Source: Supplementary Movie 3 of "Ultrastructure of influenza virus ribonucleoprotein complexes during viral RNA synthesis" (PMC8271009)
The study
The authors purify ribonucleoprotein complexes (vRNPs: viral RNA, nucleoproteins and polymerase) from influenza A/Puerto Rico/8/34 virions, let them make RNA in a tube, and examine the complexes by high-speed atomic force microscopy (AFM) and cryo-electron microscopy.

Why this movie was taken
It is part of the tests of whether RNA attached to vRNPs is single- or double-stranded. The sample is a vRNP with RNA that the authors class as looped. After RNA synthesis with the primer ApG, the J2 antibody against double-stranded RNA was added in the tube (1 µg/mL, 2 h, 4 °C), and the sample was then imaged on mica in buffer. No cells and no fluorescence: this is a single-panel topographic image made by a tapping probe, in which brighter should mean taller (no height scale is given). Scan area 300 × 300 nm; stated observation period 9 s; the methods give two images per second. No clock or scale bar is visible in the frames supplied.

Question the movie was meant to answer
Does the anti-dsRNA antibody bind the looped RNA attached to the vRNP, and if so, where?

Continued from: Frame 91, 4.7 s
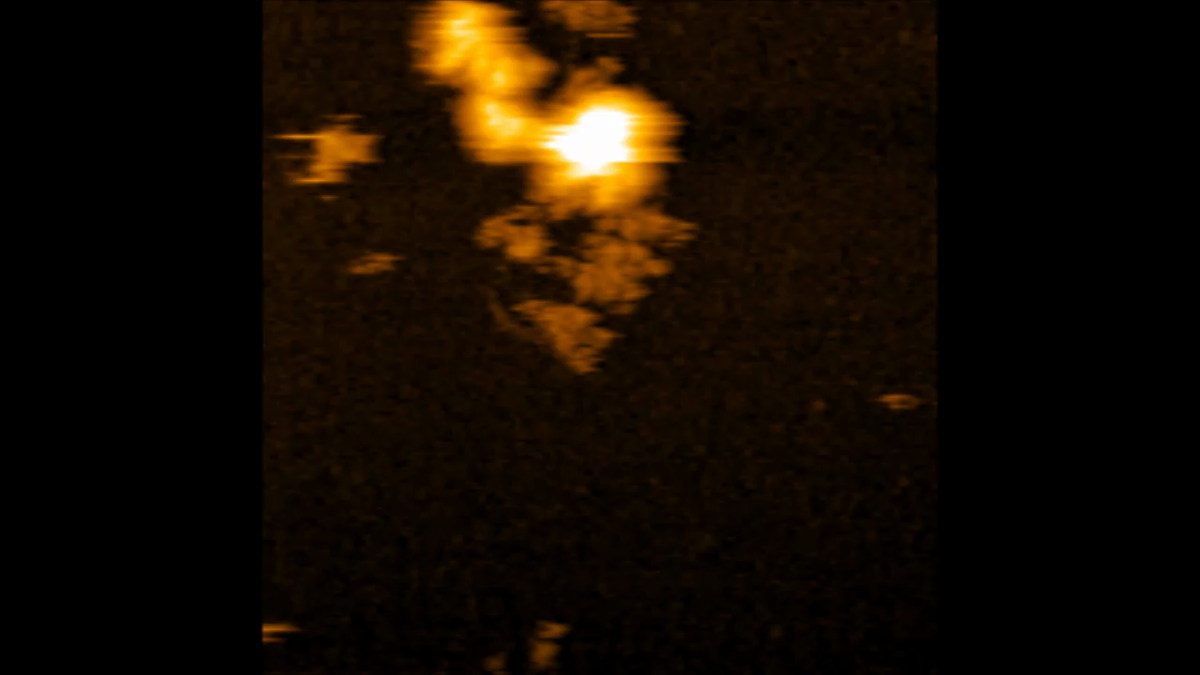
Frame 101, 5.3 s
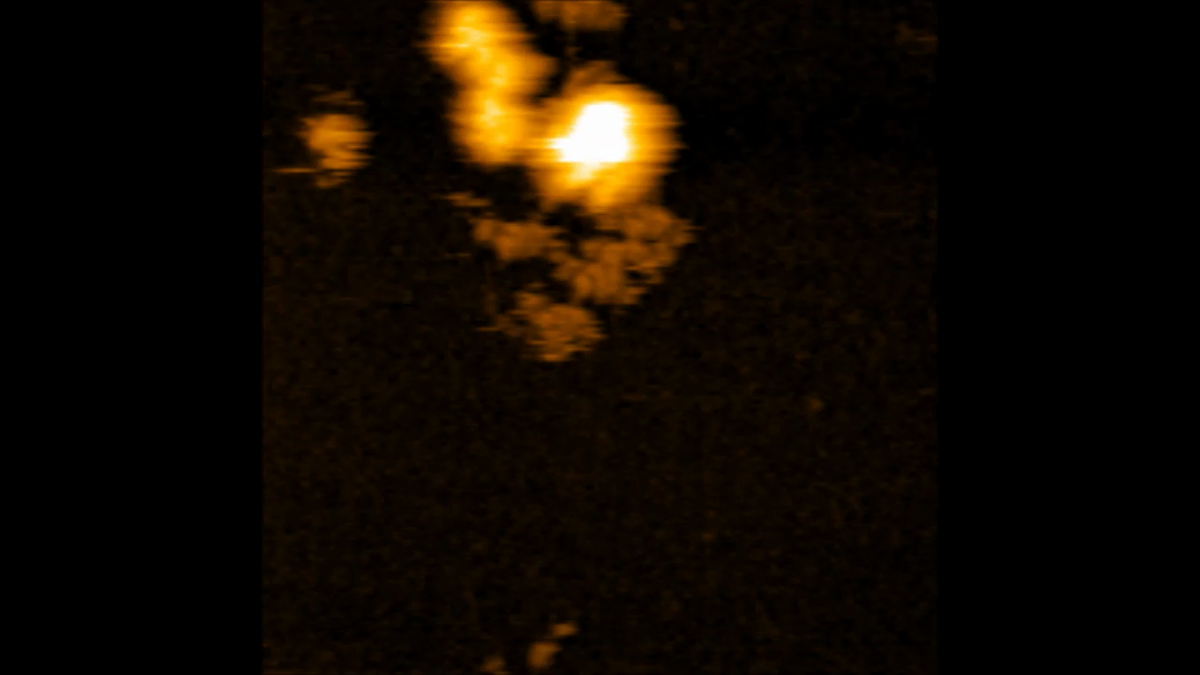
The network trades one contact for another, again without losing a bulky unit, as expected if the units are linked by slack RNA instead of resting on the vRNP. The outermost unit drops its arch toward the compact mass, leaving a dark gap there, and stretches sideways until it touches the central unit, closing the lower part of the space opened at 4.7 s. Its tall spot is gone, so that was a passing arrangement. The separate piece draws in its pointed end by about 5 nm, with a knob back on its inner side, so it folds and unfolds in place. An antibody with hinged arms could do this, but so could folded RNA with protein.

The thin strand breaks into dashes near its former path, probably because the RNA is moving. A short streak beyond the outermost unit could be its swinging arm or passing protein.

Rod and mass still touch, but a lower seam now separates them, so their contact has loosened as the rod begins to swing back. On open mica, several streaks vanish while the faint dot stays.

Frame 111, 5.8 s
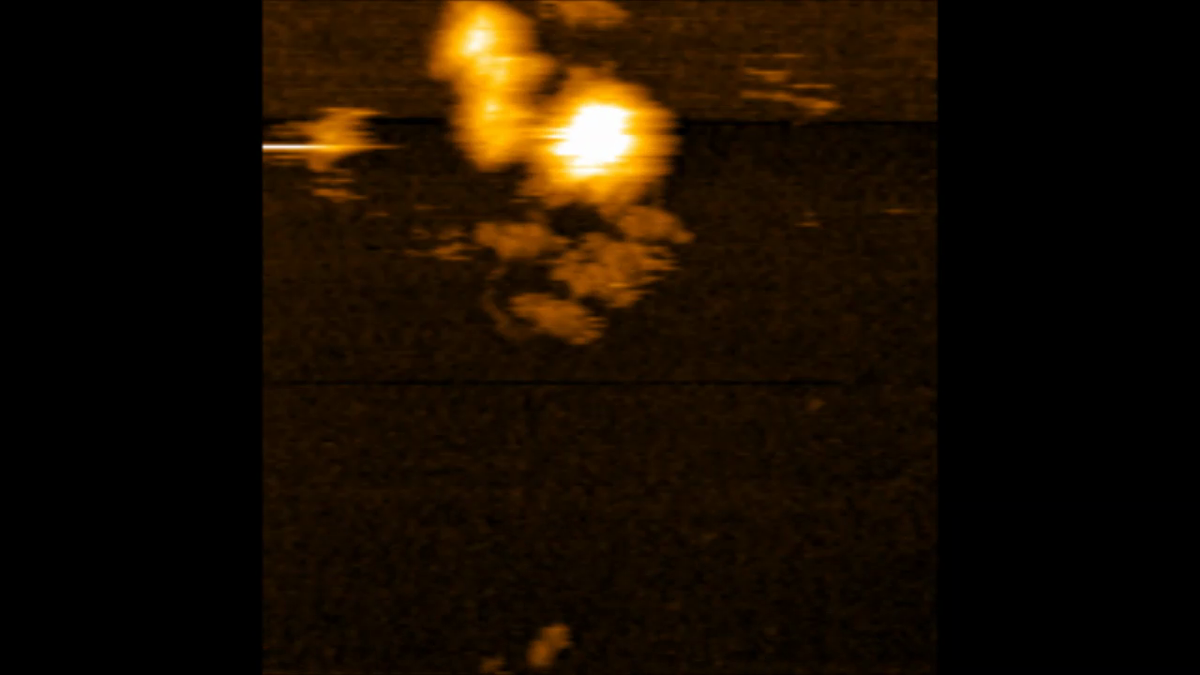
The network resolves clearly into four bulky units, with the thin strand running beside two of them, which strengthens the case for RNA carrying J2 or other protein at intervals. The strand curves for about 35 nm from just below the outermost unit to the base of the separate piece, repeating the path seen at 4.2 s. A higher background level may help it show, and a few unclear nanometres remain at its upper end, so the join is still probable.

The unit nearest the compact mass parts from the central one, which was merged with it at 5.3 s. The central unit spans about 50 nm, wide enough for more than one antibody. The separate piece turns back to a flatter angle and loses its knob, continuing its reversible folding.

Streaks beside the outermost unit are broader and have shifted, fitting passing protein more than a firmly bound arm. The large particle on open mica smears under the probe but stays. The rod's bend relaxes by about 6 nm in this one scan while its near end stays against the mass, so the bend is reversible.

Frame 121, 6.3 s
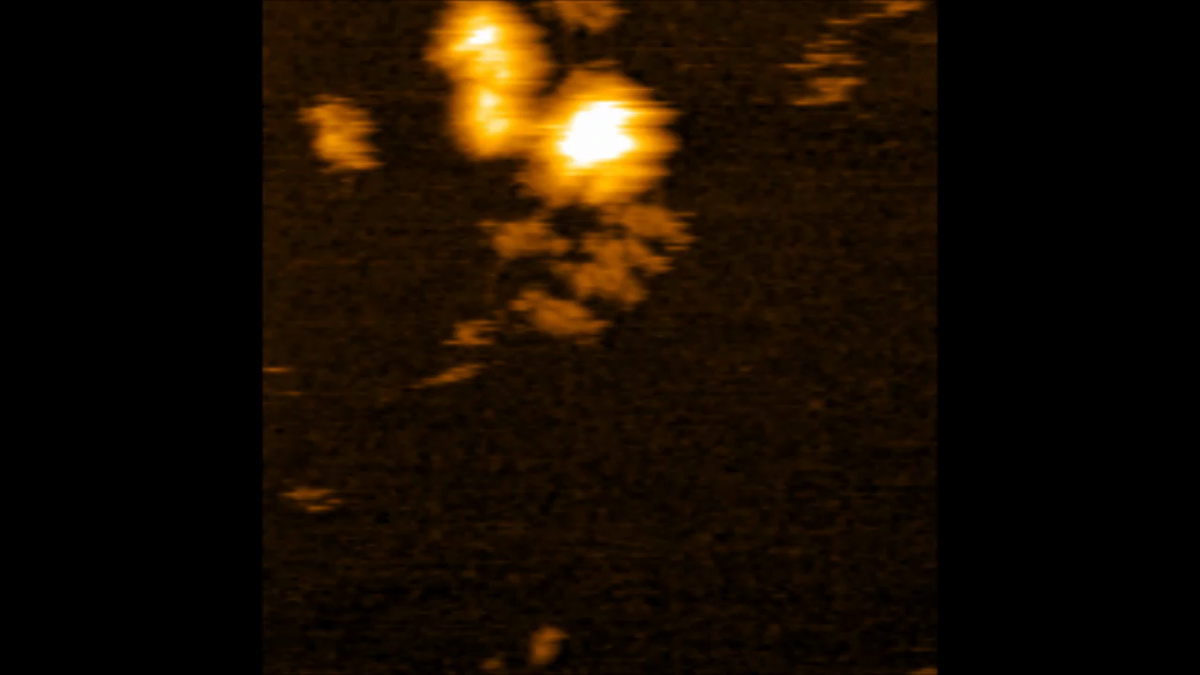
The network shifts its contacts again while all four bulky units stay, as expected for J2 or other protein held on slack RNA. The unit nearest the compact mass, separate from the central one at 5.8 s, touches it again. The central unit thins and becomes notched, so that earlier 50 nm patch was probably more than one body, or one with mobile arms. The outermost unit draws in its far end by about 5 nm, and the separate piece changes little.

The thin strand fades to a barely visible arc along its usual path, consistent with RNA lifting off the mica or moving between scan lines rather than detaching.

The streaks beside the outermost unit are gone, which favours passing protein over a bound arm. Two new streaks lie about 20 nm apart beyond the separate piece, possibly one particle sliding within tens of milliseconds. The large particle on open mica is compact again, so its smear was a probe disturbance. Rod and mass stay in contact.

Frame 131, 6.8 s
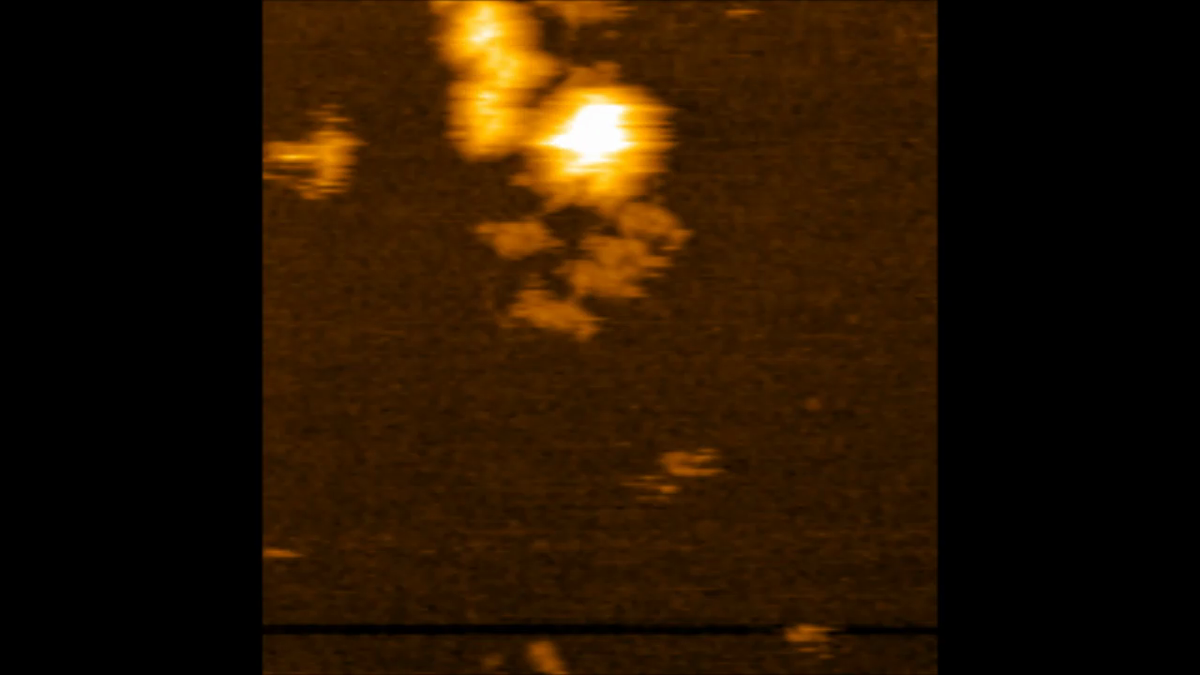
The four bulky units keep their attachments while their contacts loosen, as expected for J2 or other protein on slack RNA. The outermost unit shortens toward the central one and a cleaner gap of a few nanometres opens between them. The central unit regains a fuller outline and still touches the unit nearest the mass, so its notches at 6.3 s were a passing arrangement, not lost material.

The thin strand cannot be followed; only a faint haze remains at the base of the separate piece. Because the mica background is higher again, as when the strand was clear at 5.8 s, background level alone does not explain its visibility. The RNA is more likely lifting or moving, though detachment cannot be excluded from one frame.

The large particle on open mica slides roughly 10 nm and smears away from the rod, so it is less firmly held than it seemed. Streaks beside the separate piece vanish and others appear about 70 nm away, again fitting mobile protein. The valley between rod and mass deepens to nearly its depth in the first two seconds, so their contact has weakened and may now be no more than tip broadening across a narrow gap.

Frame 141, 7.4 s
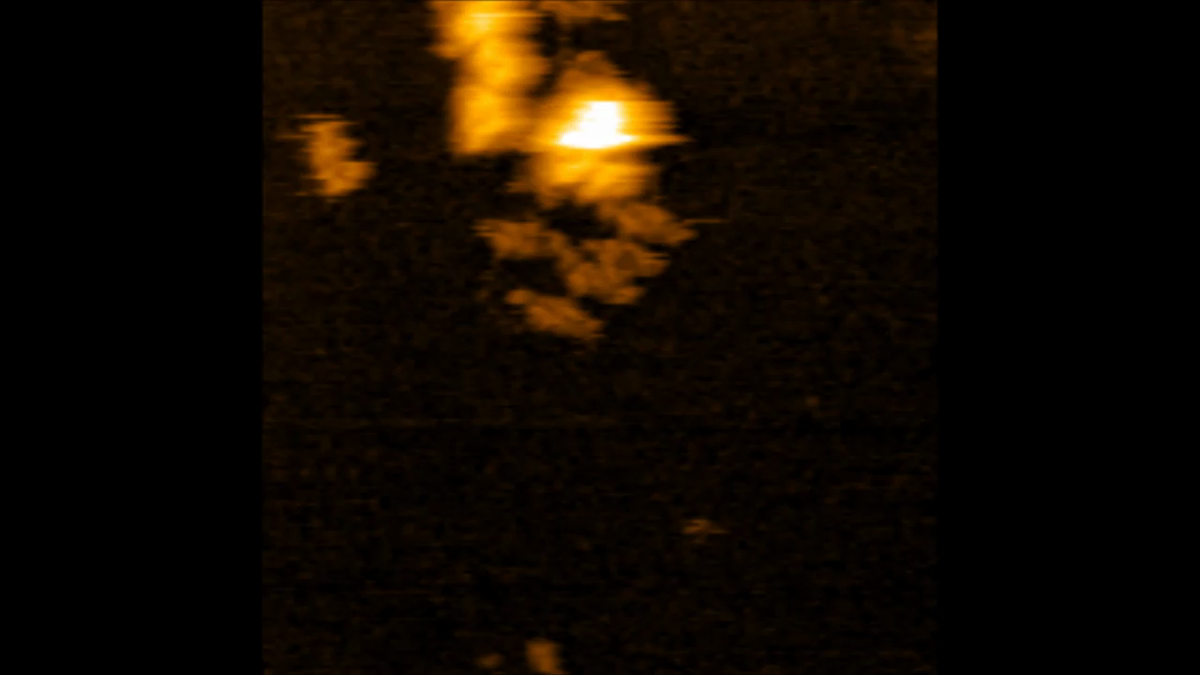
The loop network closes one contact and opens another, as expected for bulky units on slack RNA that rearrange without being released. The outermost unit, parted from the central one at 6.8 s, reaches it again through a narrow bridge, while a gap opens between the central unit and the one nearest the mass. The central unit now shows a low patch roughly 8 nm wide where its pit lay earlier, but shallower than the pit at 3.7 s. Its return at the same place suggests a recurring space between J2 arms, between neighbouring antibodies or inside a small RNA loop, which this image cannot tell apart.

Only faint specks mark the strand's usual path between the outermost unit and the separate piece. They fit RNA that is still there but mobile, and weakly argue against detachment.

The large particle on open mica is compact again and slightly nearer the rod, so it rocks around a weak anchorage. Other streaks vanish or relocate. The mass drops abruptly along one scan line, probably a tracking change rather than lost protein. A seam still separates it from the rod, so any contact is loose.

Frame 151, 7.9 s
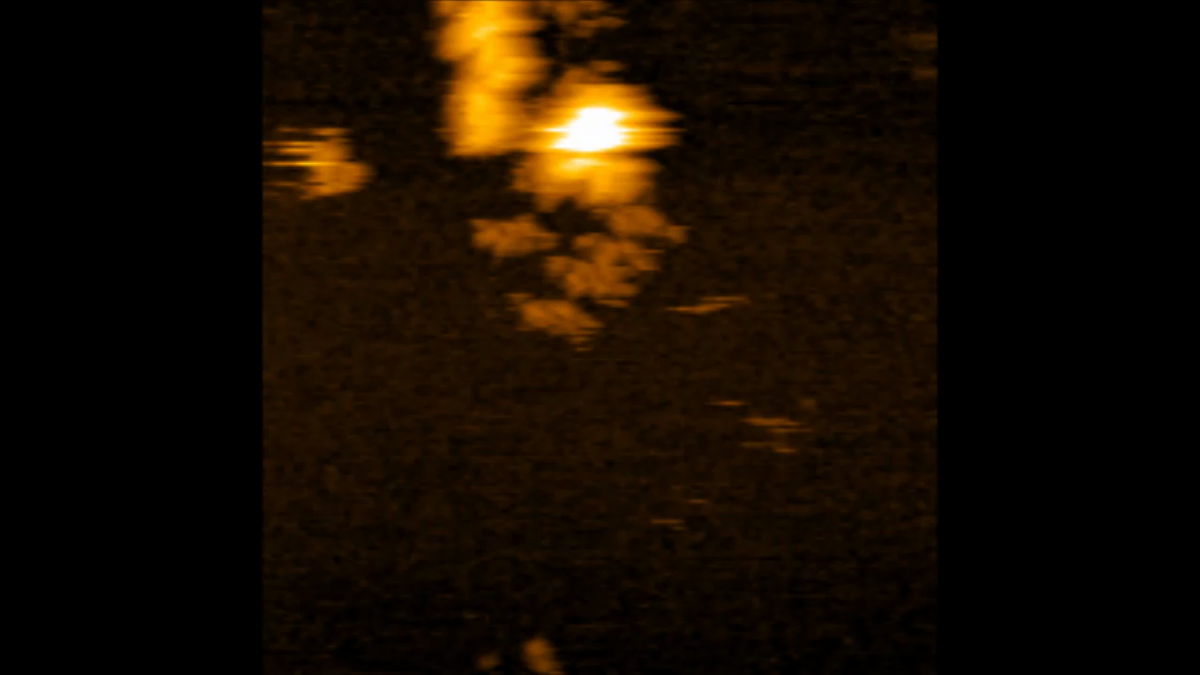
The loop network swaps contacts once more and keeps all four bulky units, as expected for J2 or other protein on slack RNA. The narrow bridge from the outermost unit to the central one is gone, leaving a gap of a few nanometres, while the central unit gains a blunt knob on that side. The bridge was probably a mobile arm or RNA-bound segment that has folded back. The low patch in the central unit has shrunk to a pit about 4 nm wide, and this unit again nearly touches the one nearest the mass.

The thin strand cannot be followed despite a raised background, so it is probably moving or lifted off the mica, though detachment remains possible.

New streaks, one about 15 nm from the central unit, fit mobile protein; none of the bulky units has gone missing to supply them. The large particle smears away from the rod, yet its body stays put. The mass steps down at nearly the same place as at 7.4 s, so a real lower shoulder may contribute, not only tracking.

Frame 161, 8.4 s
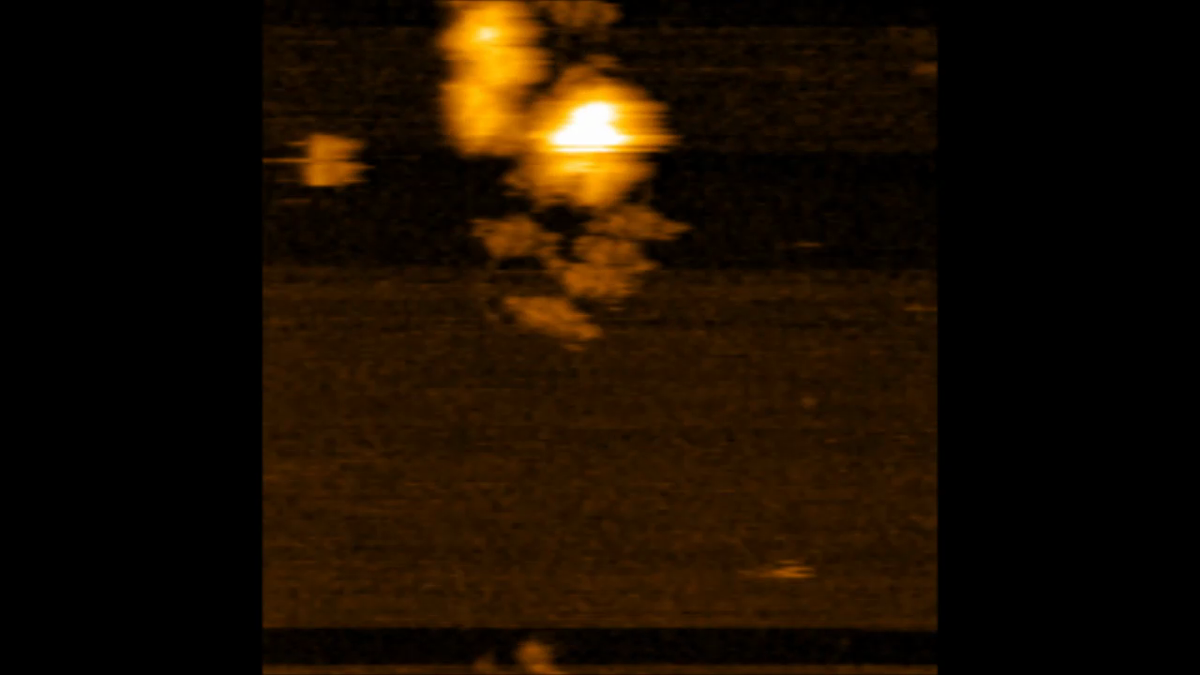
The thin strand can be picked out again, so the RNA, if that is what it is, had not detached while it was untraceable from 6.8 s. It forms a faint arc of roughly 20 nm from just below the outermost unit to the base of the separate piece, along its usual path. The background level steps across this region, so its upper join remains uncertain. Return to the same place argues for a flexible molecule held at both ends of this stretch.

All four bulky units stay, and the outermost one again meets the central unit through a narrow bridge, closing the gap seen at 7.9 s. This repeated making and breaking of contact fits mobile antibody arms or slack RNA. The separate piece loses its inner knob, as before.

The large particle is compact again, and the earlier streaks give way to others elsewhere. The mass's step now coincides with a whole-line background shift, which weakens the case for a real shoulder.

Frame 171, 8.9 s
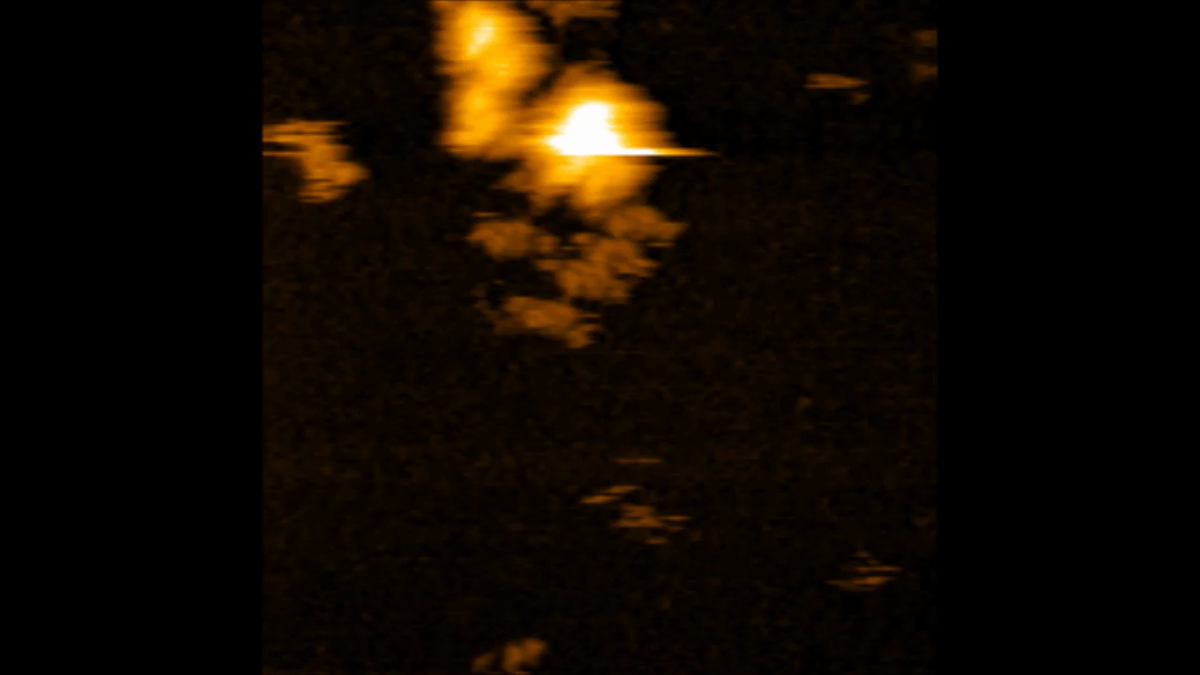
The bulky units end the record still gathered below the compact mass, as expected for J2 or other protein held on slack RNA. The narrow bridge from the outermost unit to the central one has thinned to a nearly closed gap of a few nanometres, while the central unit becomes more notched and still meets the unit nearest the mass. The separate piece keeps its length, and a low shelf, probably RNA lying against it, shows at its end nearest the thin strand. Farther up, the strand breaks into faint specks and cannot be followed to the outermost unit, so that stretch is probably mobile again.

Mobile protein differs sharply: a broken cluster of streaks appears about 65 nm beyond the separate piece, and the large particle smears away from the rod while its body stays.

The mass drops just after a tall single-line flash, further favouring a probe disturbance over a real shoulder.

Over about 9 s the bulky units and their strand move with the mica, which drifts by about 13 nm, so they are held near the vRNP by a tether or by the surface. That alone does not identify them. The case for J2 rests more on comparison: without antibody, the study's looped RNA is a thin strand lacking such a crowd of units.

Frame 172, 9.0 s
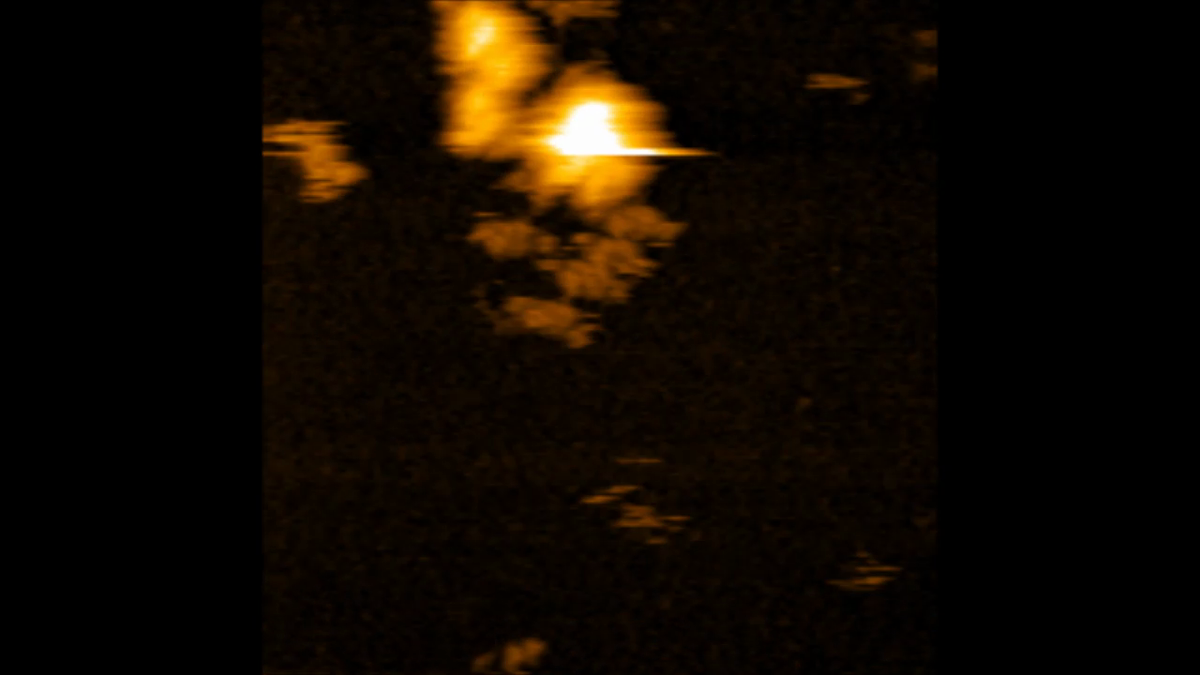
The vRNP and its attached network show no change, and this image carries no new information about them. At two images per second, 0.1 s is too short for a new scan, and even the broken streaks of mobile protein and the single-line flash on the compact mass repeat exactly, so this is the 8.9 s scan shown again. The match therefore cannot be read as the RNA or the bulky units coming to rest.

Binding of J2 to looped RNA below the mass remains the likely answer, resting on the units' antibody-like size, their mobile parts, the intermittent strand beside them and the absence of such a crowd on antibody-free loops. It would suggest that some of this RNA is double-stranded, but not whether the duplex is product paired with template or a self-folded strand.

